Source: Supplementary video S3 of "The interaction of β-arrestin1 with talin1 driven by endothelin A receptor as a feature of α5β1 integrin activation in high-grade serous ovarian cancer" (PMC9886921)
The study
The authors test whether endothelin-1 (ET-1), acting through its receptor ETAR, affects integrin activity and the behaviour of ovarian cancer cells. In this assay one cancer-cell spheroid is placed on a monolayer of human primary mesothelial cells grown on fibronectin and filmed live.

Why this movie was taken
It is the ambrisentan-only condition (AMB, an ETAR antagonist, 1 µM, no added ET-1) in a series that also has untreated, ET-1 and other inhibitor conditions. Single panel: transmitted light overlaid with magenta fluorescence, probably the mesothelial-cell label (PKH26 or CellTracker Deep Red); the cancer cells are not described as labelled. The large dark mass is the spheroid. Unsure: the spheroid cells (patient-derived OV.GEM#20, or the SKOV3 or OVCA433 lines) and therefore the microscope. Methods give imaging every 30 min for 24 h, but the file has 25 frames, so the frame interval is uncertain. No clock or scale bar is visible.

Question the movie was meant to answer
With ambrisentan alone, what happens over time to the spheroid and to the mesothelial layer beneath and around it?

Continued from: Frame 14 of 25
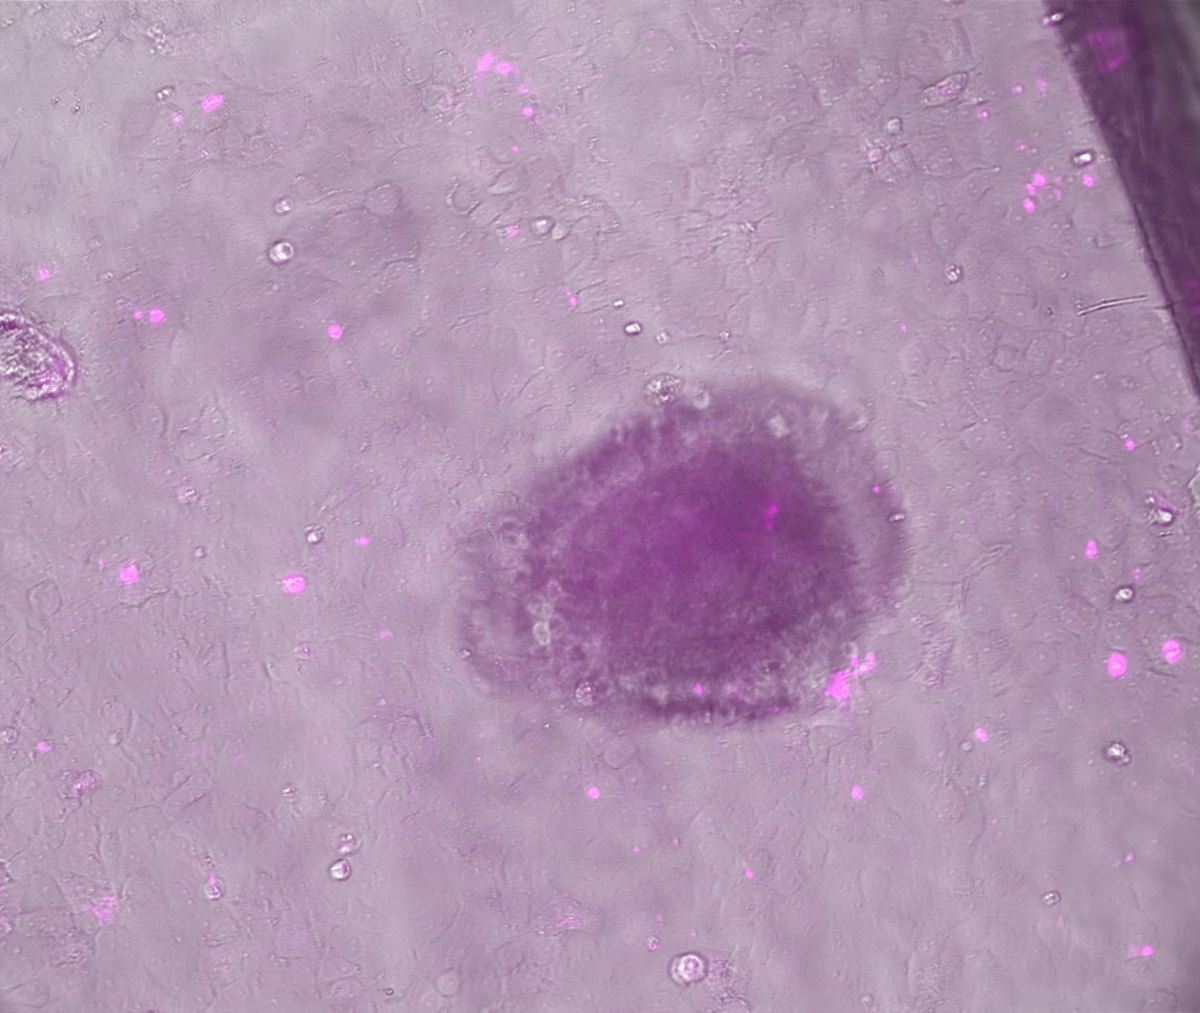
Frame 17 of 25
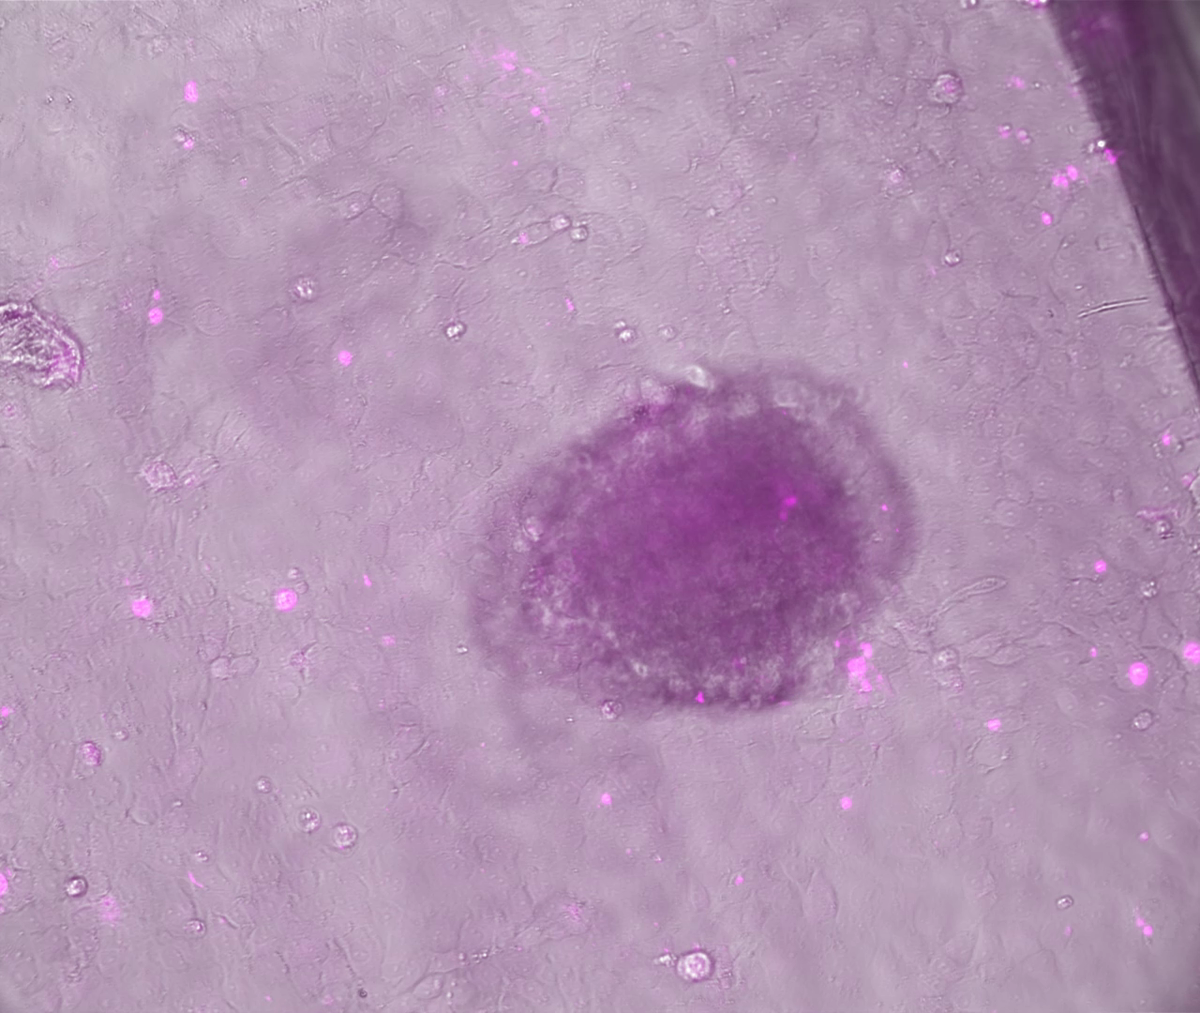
The spheroid has reversed and is moving back away from the side it slid toward, still as one cohesive body. Its centre has returned by about 5% of its breadth: the upper border advanced and the lower border drew back, with size and proportions unchanged. The labelled spot over the core stayed within a few percent of the breadth through this reversal, which supports its being a mesothelial cell beneath. A body that goes out and comes back fits rocking, drift or shifting attachment better than directed migration.

The reversal also explains the rim. The granular cell on the upper border was gradually enclosed as that border advanced over it, whereas its counterpart below now sits at the outer edge because the border drew back past it; last note's idea that both were loosening fits only the lower one. The tapered end is more diffuse; without flat cells emerging, defocus explains that as well as thinning.

The labelled clump broke up from a compact body with a streak into several smaller pieces, consistent with cells separating or one fragmenting. Beyond it, a round cell appears and elongated cells become clearer. They have no visible origin in the rim, so they are probably mesothelial cells rather than outgrowth. No cleared zone has opened, which still fits weak traction under ambrisentan.

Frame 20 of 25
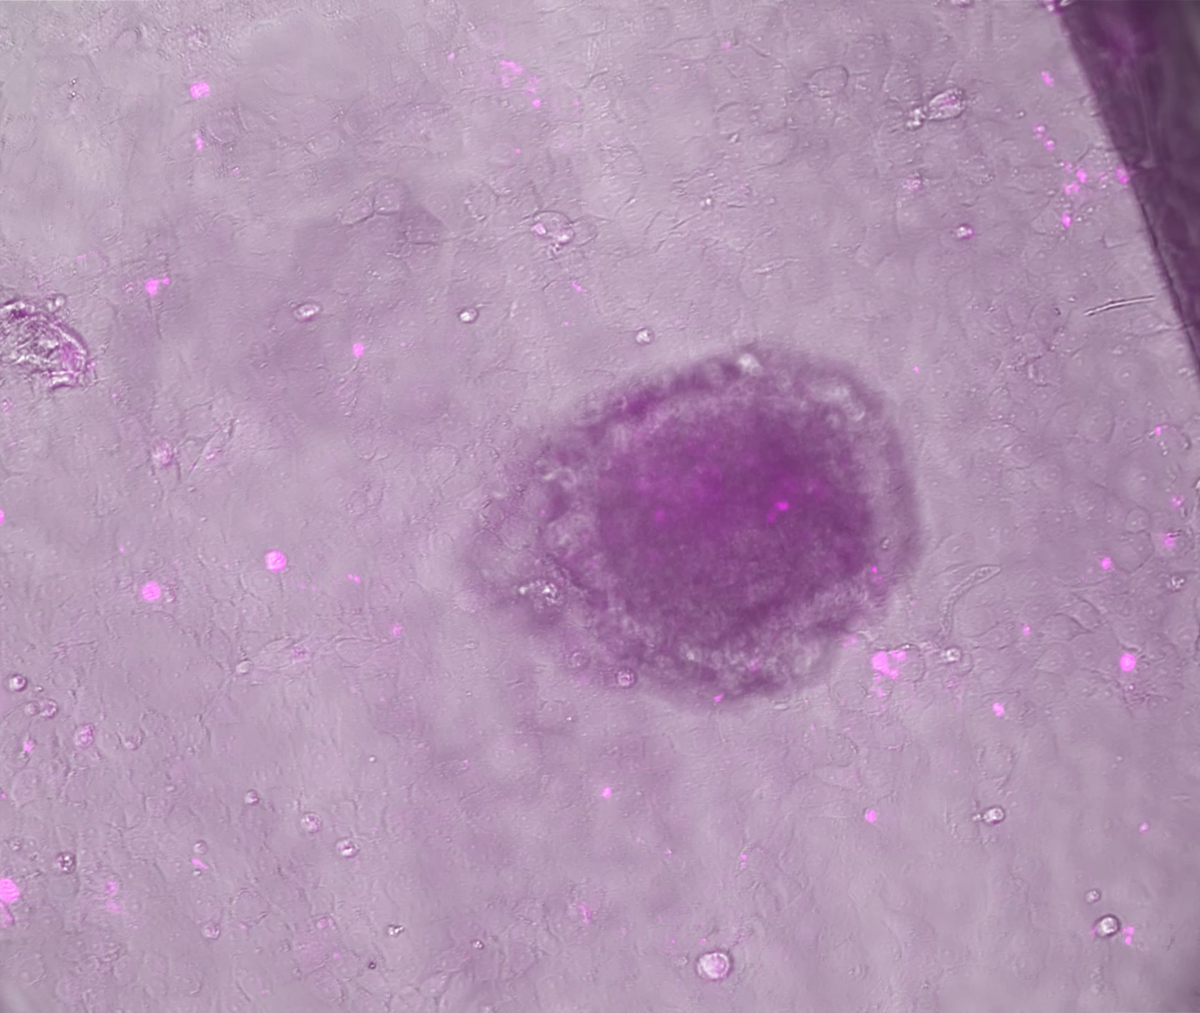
The spheroid keeps moving back away from the labelled clump, by another 4% of its breadth or so, and the margin at its tapered end has widened. Most of this happened in the last two steps: the dense core sits farther from that end, so the less opaque margin grew from about a quarter of the breadth to nearly 30%, and single cells can be made out in it. The tip extends only slightly and overall breadth is almost unchanged, so a core shifting or tilting over its base fits at least as well as early flattening. A focus change could add to the clarity.

At the tip a round, granular cell appears and then becomes irregular and speckled, suggesting blebbing or death, though division is possible. The granular cell on the lower border has moved back in with the rim, which argues against my earlier reading that it was loosening.

The labelled clump has gathered again and moved outward, so it is separating from the retreating spheroid, while labelled cells near the well edge have dispersed. Flat mesothelial cells remain visible beside the rim. Weak traction under ambrisentan remains plausible, but the contact under the core is still hidden.

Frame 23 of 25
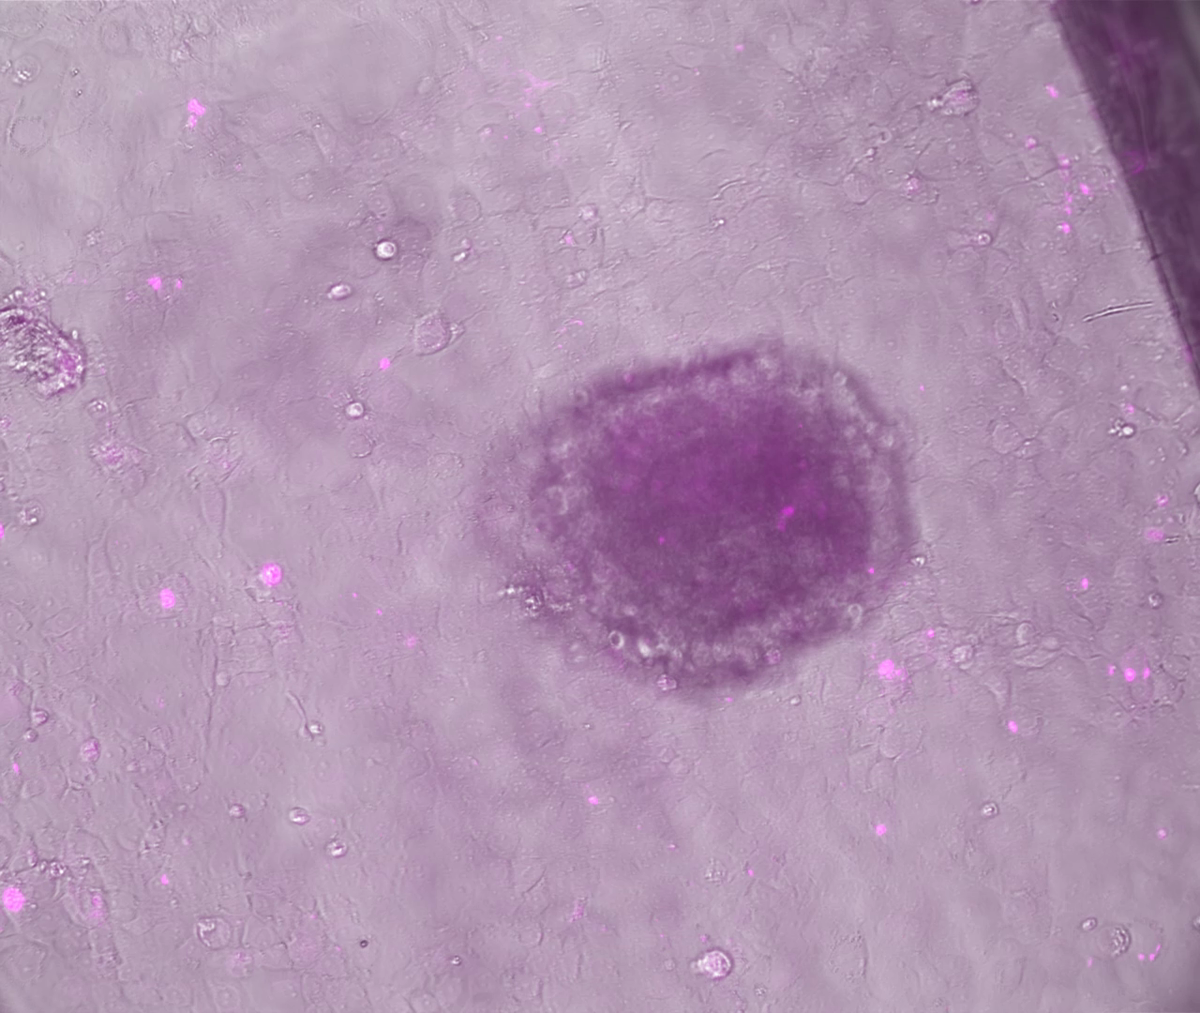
The spheroid is still backing away from the labelled clump without sending out cells, and the ground it gives up is still mesothelium. It moved by another 4% of its breadth and a clear gap opened between rim and clump, where flat, nucleated cells lie edge to edge. The strip that lay under this part of the rim was therefore not cleared, although an overhanging rim need not have touched it. The tapered end has become less distinct, with no flat cells leaving it, but its margin is nearly as wide as before, so a persistent thin edge seen less clearly fits as well as a real loss.

Rim cells are still rearranging. The granular cell on the lower border moved along it toward the labelled clump, slowing as it went, and several round cells became distinct just inside that border. They may be loosening or simply coming into focus; none spreads. The speckled cell at the tip has become a scatter of granules projecting past the border, which favours breakdown over division.

A labelled cell farther out separated into pieces, probably by fragmentation, while the clump became smaller and more compact. Weak traction under ETAR blockade remains plausible, but not demonstrated here.

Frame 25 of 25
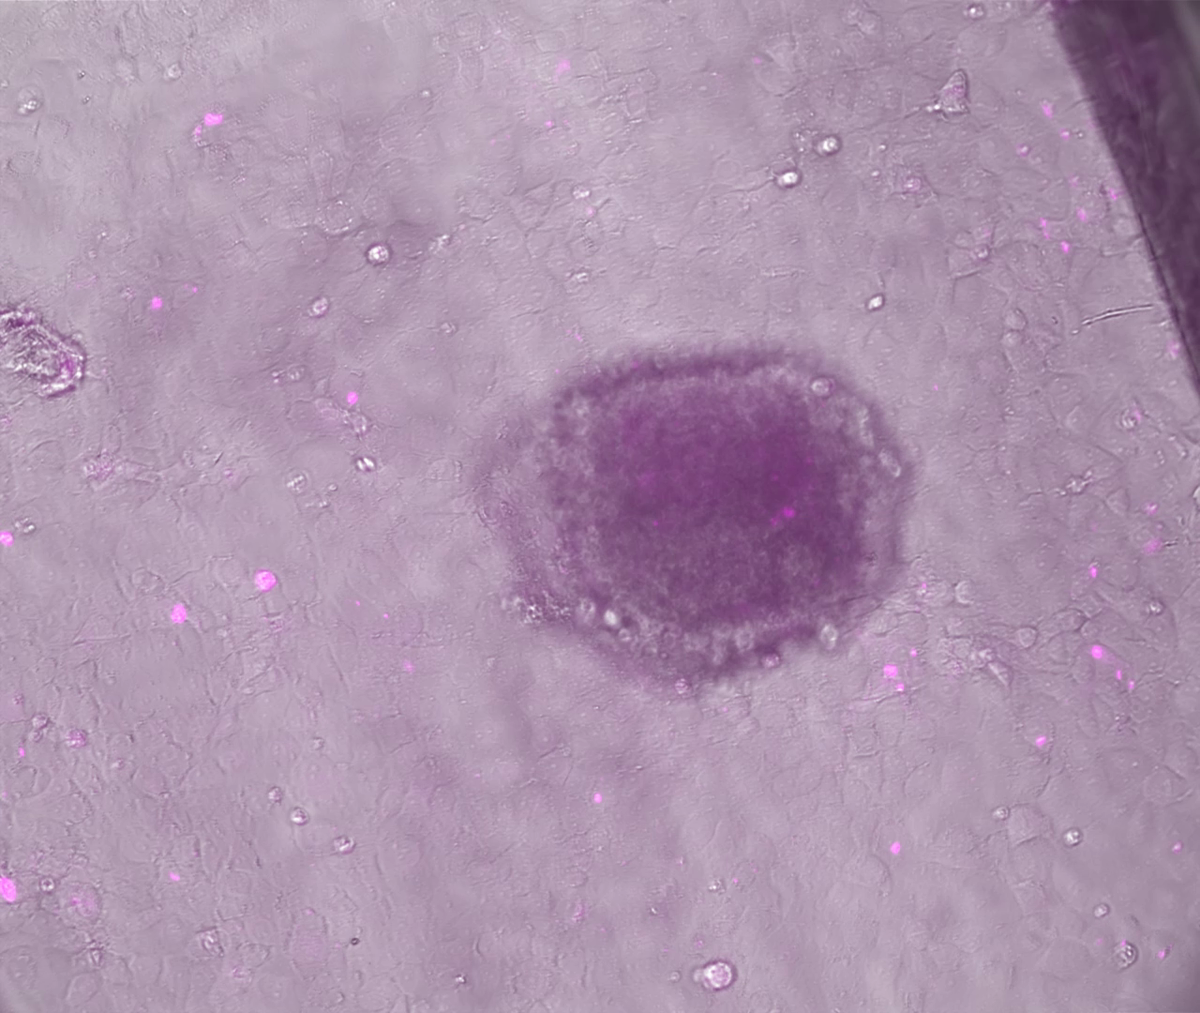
The spheroid ends the movie as a compact, cohesive body that has almost stopped moving, with a thin, translucent shelf at its tapered end and no gain in overall breadth. The shelf is easier to see but hardly wider than in the previous interval, so focus or tilt probably changed its visibility more than its extent. No flat cells advance from it. More round cells stand out along the lower and far rims, still tucked against the cluster, while the granular debris at the tip persists, supporting local breakdown.

Flat mesothelial cells still lie beside the rim, including in the strip the spheroid has vacated, and the labelled clump has split into smaller pieces, with no visible clearance. Farther out, a granular round cell appears, then two round cells occupy its neighbourhood; division is possible.

Over the whole movie the spheroid slid out and came back, contracted its footprint by almost a tenth and remodelled its rim without lasting outgrowth. This is consistent with limited traction under ambrisentan, but without the control movies, and with the contact under the core hidden, ETAR blockade cannot be shown to be the cause.

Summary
The assay models peritoneal implantation. In other work, clearance needs integrin adhesion to matrix and actomyosin force (PMC8337086) and is scored as a label-free gap under the spheroid (PMC10804625). Mesothelial cells also secrete ET-1 and carry ETAR (PMC8672058), so ambrisentan acts on both cell types here.

The frame interval is uncertain, so times are frame numbers. In frames 1–6 the spheroid sat as a thick, cohesive mass with round rim cells on a continuous-looking mesothelium. By frame 11 it had slid toward the labelled clump and well edge by about 12% of its breadth. It paused until frame 14, then moved back by about 14% by frame 25, leaving flat mesothelial cells where its rim had been. Its footprint shrank by about 9%. From about frame 19 the margin at its tapered end was slightly wider and later varied in clarity. Adhesion and cortical tension probably kept the body together. Labelled cells moved, clustered and fragmented individually, and granular debris formed at the spheroid's tip.

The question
The movie answers partly. With ambrisentan alone the spheroid stays compact, wanders, contracts slightly and sends out no flat cells. The mesothelium meets the visible rim throughout, and the strip uncovered at the lower rim after frame 14 is intact. A labelled spot over the core keeps nearly the same place on the sheet from frames 1 to 25 while the spheroid moves across it, so at least one labelled cell probably persists beneath. The rest of the contact is hidden.

The series' other movies help to place this. The untreated spheroid also stays compact, yet a label-poor patch appears to enlarge beneath it, so compactness does not show absence of clearance. With ET-1 the spheroid first contracts, then unlabelled, granular outgrowth fans from one end and later from more of the rim. With ambrisentan plus ET-1 it stays compact, shrinks by about 16% and shows no fan. This fits ETAR being needed for ET-1-driven outgrowth, but with one spheroid per condition it is not proof. In the ambrisentan-only movie no discrete label-free patch is seen, but this spheroid is more opaque than the untreated one, so a hidden gap cannot be excluded.

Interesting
The spheroid slid out and back past labelled spots that stayed in place, so it did not drag the layer. I am fairly sure of the movement, not its cause. The ambrisentan plus ET-1 spheroid also wandered out and back, with different timing, so drift or rocking is as likely as weak α5β1 anchorage. Gentle flow or tilting with and without an α5β1-blocking antibody, plus traction-force microscopy, would test it.

The thin margin at one end (frames 20 and 25) lies where round cells crowded in frame 1. It could mean localised attachment, or a core that shifted or tilted over its base. Confidence is low. Confocal stacks with F-actin, paxillin and active-α5β1 staining would separate these.

Brightly labelled area outside the spheroid falls by more than three quarters by frame 14, well before the end, as labelled cells break into smaller pieces, while the diffuse label of the sheet falls only slightly over that time. Uniform bleaching would not explain this alone; cell death with uptake or loss of fragments could. Confidence is moderate for fragmentation, low for uptake. A caspase reporter, a stable nuclear label and spheroid-free, ambrisentan-treated layers would test it.

